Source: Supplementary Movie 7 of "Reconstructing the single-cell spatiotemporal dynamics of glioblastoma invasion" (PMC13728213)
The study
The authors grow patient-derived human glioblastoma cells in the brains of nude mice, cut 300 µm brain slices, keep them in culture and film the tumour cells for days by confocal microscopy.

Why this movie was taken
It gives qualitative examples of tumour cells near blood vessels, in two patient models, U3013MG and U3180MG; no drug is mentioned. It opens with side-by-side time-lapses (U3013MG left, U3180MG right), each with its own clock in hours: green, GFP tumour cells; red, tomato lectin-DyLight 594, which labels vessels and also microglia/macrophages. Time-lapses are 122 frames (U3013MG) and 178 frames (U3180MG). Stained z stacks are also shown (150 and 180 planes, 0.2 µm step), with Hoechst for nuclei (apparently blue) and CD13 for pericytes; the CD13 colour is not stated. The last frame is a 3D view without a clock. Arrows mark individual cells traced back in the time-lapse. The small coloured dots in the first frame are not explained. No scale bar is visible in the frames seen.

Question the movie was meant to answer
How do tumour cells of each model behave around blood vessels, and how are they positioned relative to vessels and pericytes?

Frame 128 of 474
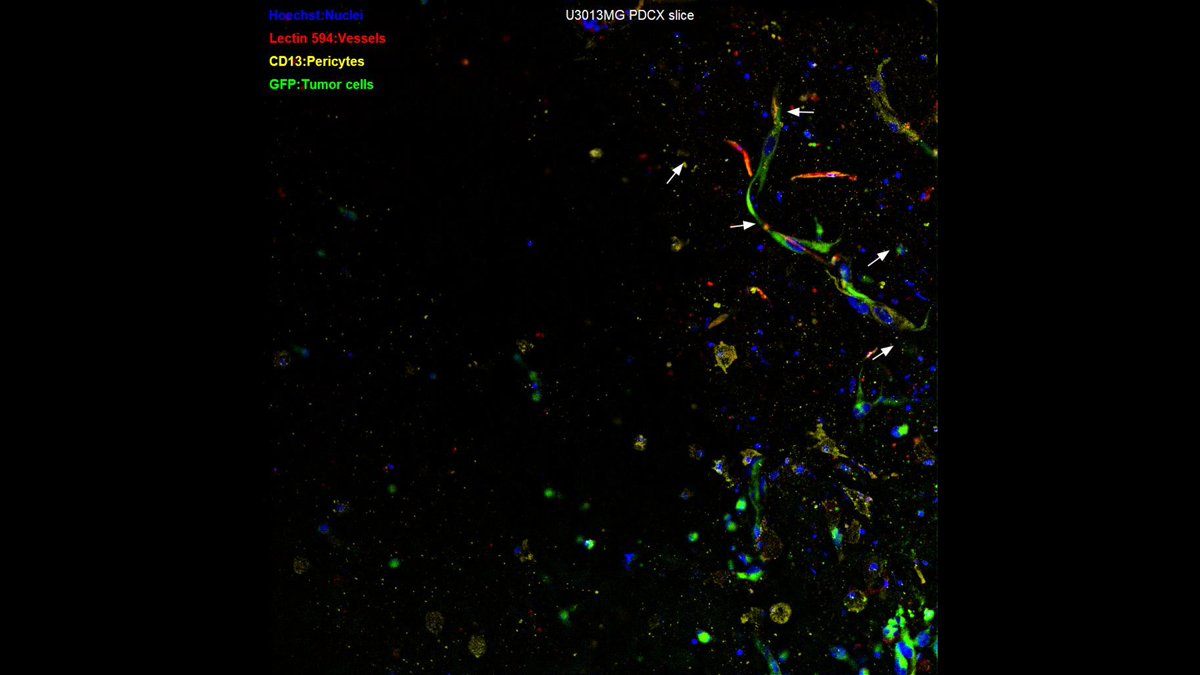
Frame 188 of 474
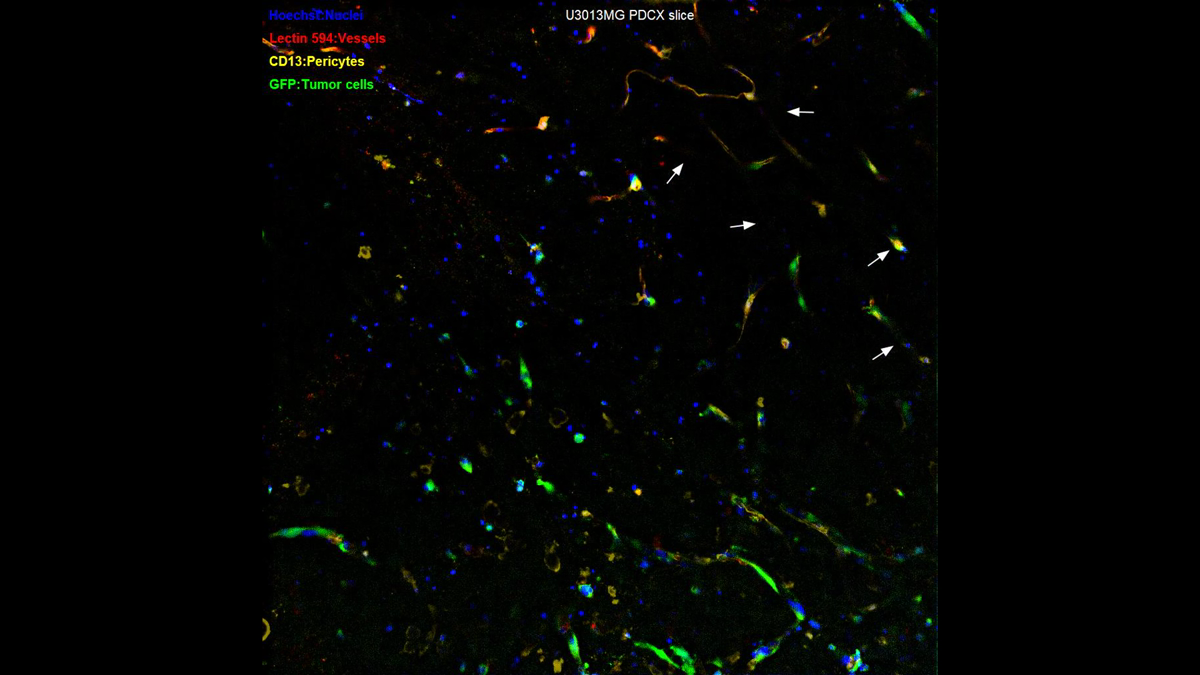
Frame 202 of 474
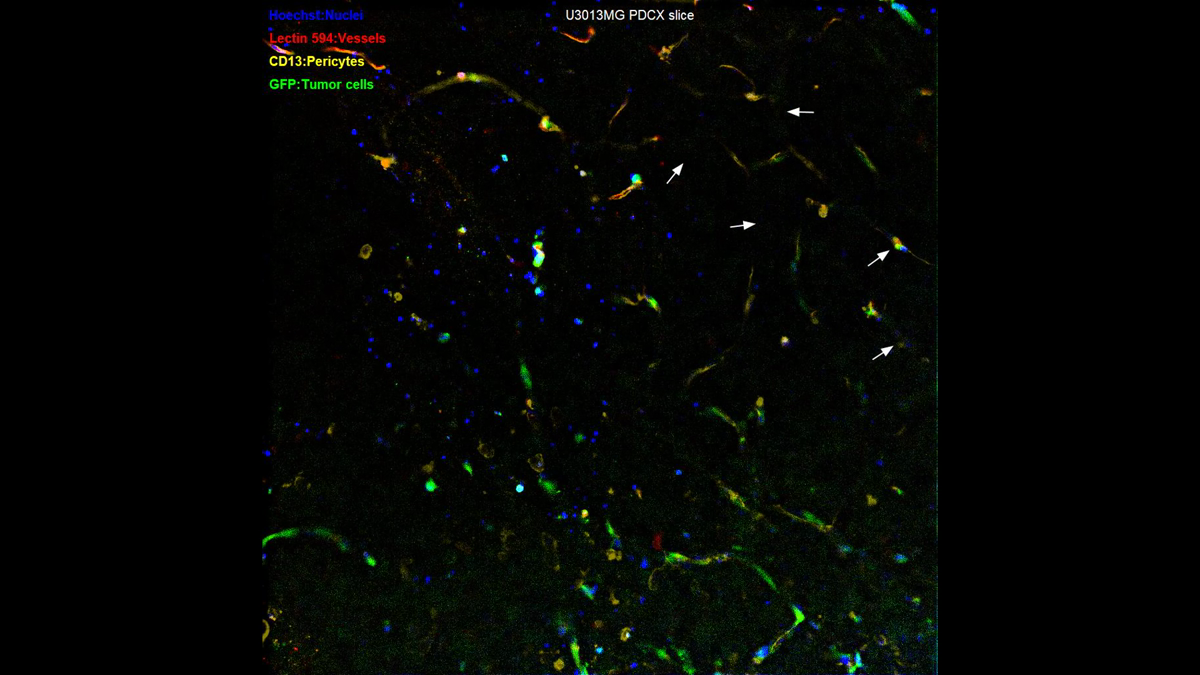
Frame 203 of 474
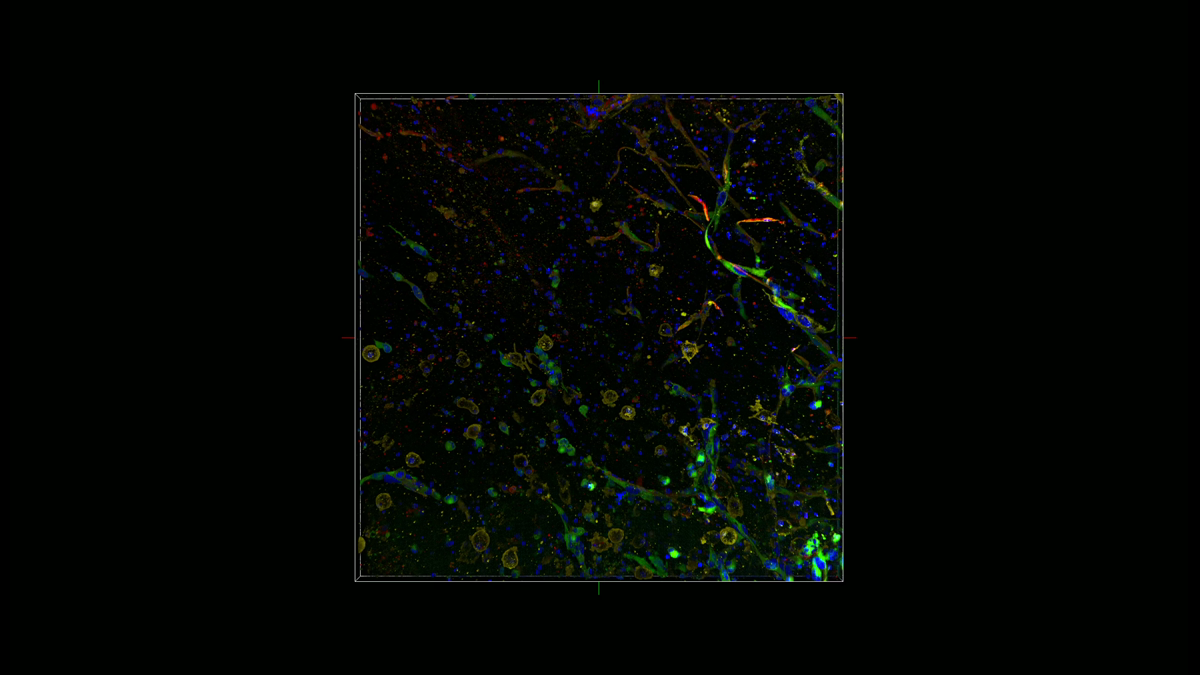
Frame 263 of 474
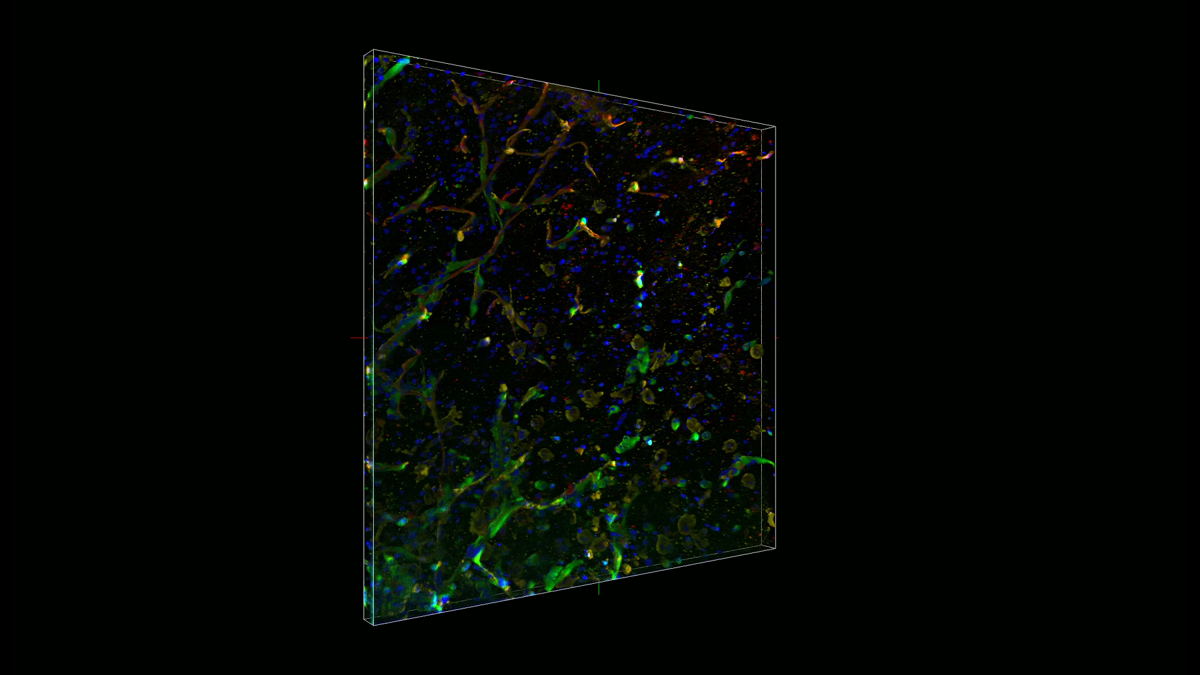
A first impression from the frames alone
Rounded CD13 cells show little lectin, which weakens a simple macrophage reading. Seen: the isolated CD13-positive rings and ruffled spheres carry little evident lectin, while capillaries in the same volume show strong lectin-CD13 overlap. The background says lectin also labels microglia and macrophages, so lectin-positive rounded cells would be expected. Inference: these may be detached or rounded pericytes, fibroblast-like cells, or macrophages that never met or have lost live-applied lectin. The notes favour macrophages without weighing this mismatch.

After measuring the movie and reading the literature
Round CD13 cells may be lectin-poor macrophages
In one cultured mouse brain slice bearing human glioblastoma, 30 of 30 round cells outlined by the "pericyte" marker CD13 lack the strong vessel dye that capillaries carry, but the dye is also missing at half the places where dye-filled round cells were seen alive, so its absence cannot tell a macrophage from a rounded pericyte.

What cannot be tested comes first. No myeloid marker and no second pericyte marker was imaged with CD13, so the identity of these cells is inferred. All rings come from one U3013MG stack.

The first reader's observation holds. I kept 30 rounded CD13 cells, each with a thin membrane and usually one small off-centre nucleus. None of the 30 membranes reaches the median lectin signal of vessel pieces (0 of 30). Median lectin excess is -0.01 of the CD13 signal, against +0.16 in 82 vessel pieces. Interiors are redder than their surroundings in 28 of 30 cells, but by less than 3 grey levels. Clear specks are no commoner per cell than in the surrounding tissue (4 of 30 against 3 of 30), and two cells hold most of them.

Does a lectin-poor membrane argue against macrophages? Here it is a weak test. I aligned the live film with the fixed stack. At 8 of 16 places where a compact lectin-positive cell was seen alive, the fixed stack has almost no lectin. Random positions do as well (45%), whereas 92% of 207 live-vessel positions are still positive. Movement or depth could explain this, and with a wider search only 4 of the 8 stay empty. Three of 5 rings inside the live frame lie near a live lectin cell (p=0.03; 5 of 5 at a lower threshold), which is suggestive only.

Movie 5 shows the plausible live counterpart. In untreated corpus callosum, round lectin cells go from 10 to 30 over 112 hours; clodronate panels end with 1 and 4. It is one region per condition, and cortex shows little difference.

One result speaks against a simple match. U3180MG slices also contain live compact lectin cells, yet the U3180MG stack shows no isolated CD13 ring among 30 candidates displayed. Lectin-positive myeloid cells therefore do not generally become CD13 rings; something particular to U3013MG, the region or that slice must matter.

CD13 is a known macrophage membrane protein, and the antibody is against mouse CD13. I put macrophages or amoeboid microglia at 0.7, and detached pericytes, which are known to become amoeboid after stroke, at 0.15. The first reader is partly supported: the mismatch is real, and "macrophages that have lost or lack lectin" was among the options offered.

The paper uses CD13 as a pericyte marker and, in the passages searched, does not mention these cells, though Supplementary Figures 4D and 16D show some. What remains new is small: in this slice CD13 alone should not be read as pericyte.

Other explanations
Detached, rounded pericytes: about 0.15. For: CD13 positive; lectin-poor rim; after stroke pericytes leave vessels and become amoeboid; absence in U3180MG, the model the paper says does not disrupt vessels. Against: large size, small eccentric nucleus, about 30 isolated cells in one field; the stroke cells gain microglial markers and CD13 mRNA falls in the cultured equivalent.
Fibroblast-like or meningeal cells: about 0.08. For: CD13-bright tissue at the top of the field. Against: spherical shape, and most rings lie in the lower half.
Dying or swollen cells with non-specific staining: about 0.07. Against: nuclei present, thin sharp rim. No death marker in this stack.
Display artefact (GFP adding green, 8-bit clipping, colour compression): may hide weak rim lectin, but rim means are 36-121, so unsaturated on average, and 0 of 30 rims reach the vessel median. It could also make the under-3-grey-level interior excess.

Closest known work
PMC4131168 (opened; nearest to the open question): after stroke, mouse pericytes leave capillaries, become amoeboid and gain Iba1/CD11b; CD13 mRNA falls in cultured pericytes. Same: mural-marker cells off vessels. Differs: stroke, lineage reporter, no CD13 ring cells described in the passages read.
PMC3766993 (opened; nearest to the best reading): CD13 is on monocytes, macrophages and dendritic cells and moves to phagosomes. Differs: human cells in culture.
PMC13728213 (source, opened): round lectin-positive microglia/macrophages and clodronate depletion; CD13 as pericyte marker only.
PMC13204157 (abstract only): amoeboid microglia and large macrophages in brain slices.
Left as new: only that CD13 marks about 30 isolated round, lectin-poor cells in one glioblastoma slice, so CD13 alone is not a safe pericyte label there.

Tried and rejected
My first placement test used 4 rings and left out one that does fall inside the live frame; with all 5 the result is weaker at the same threshold (3 of 5, p=0.03). The earlier claim that 8 of 30 cells hold specks against 5% of background was too strong: surrounding annuli give 4 of 30. Field-wide counts of compact fixed lectin objects were noisy (7-17 in U3013MG, 21-23 in U3180MG, many vessel pieces). Rim contrast is biased by GFP: one ring touching tumour cells gave -0.69. Depth: best planes lie at stack frames 6-45 of 75, and half-maximum spans of 14 rings are about 26-45 frames, so these are closed bodies. Movie 6 was judged by eye, not counted.

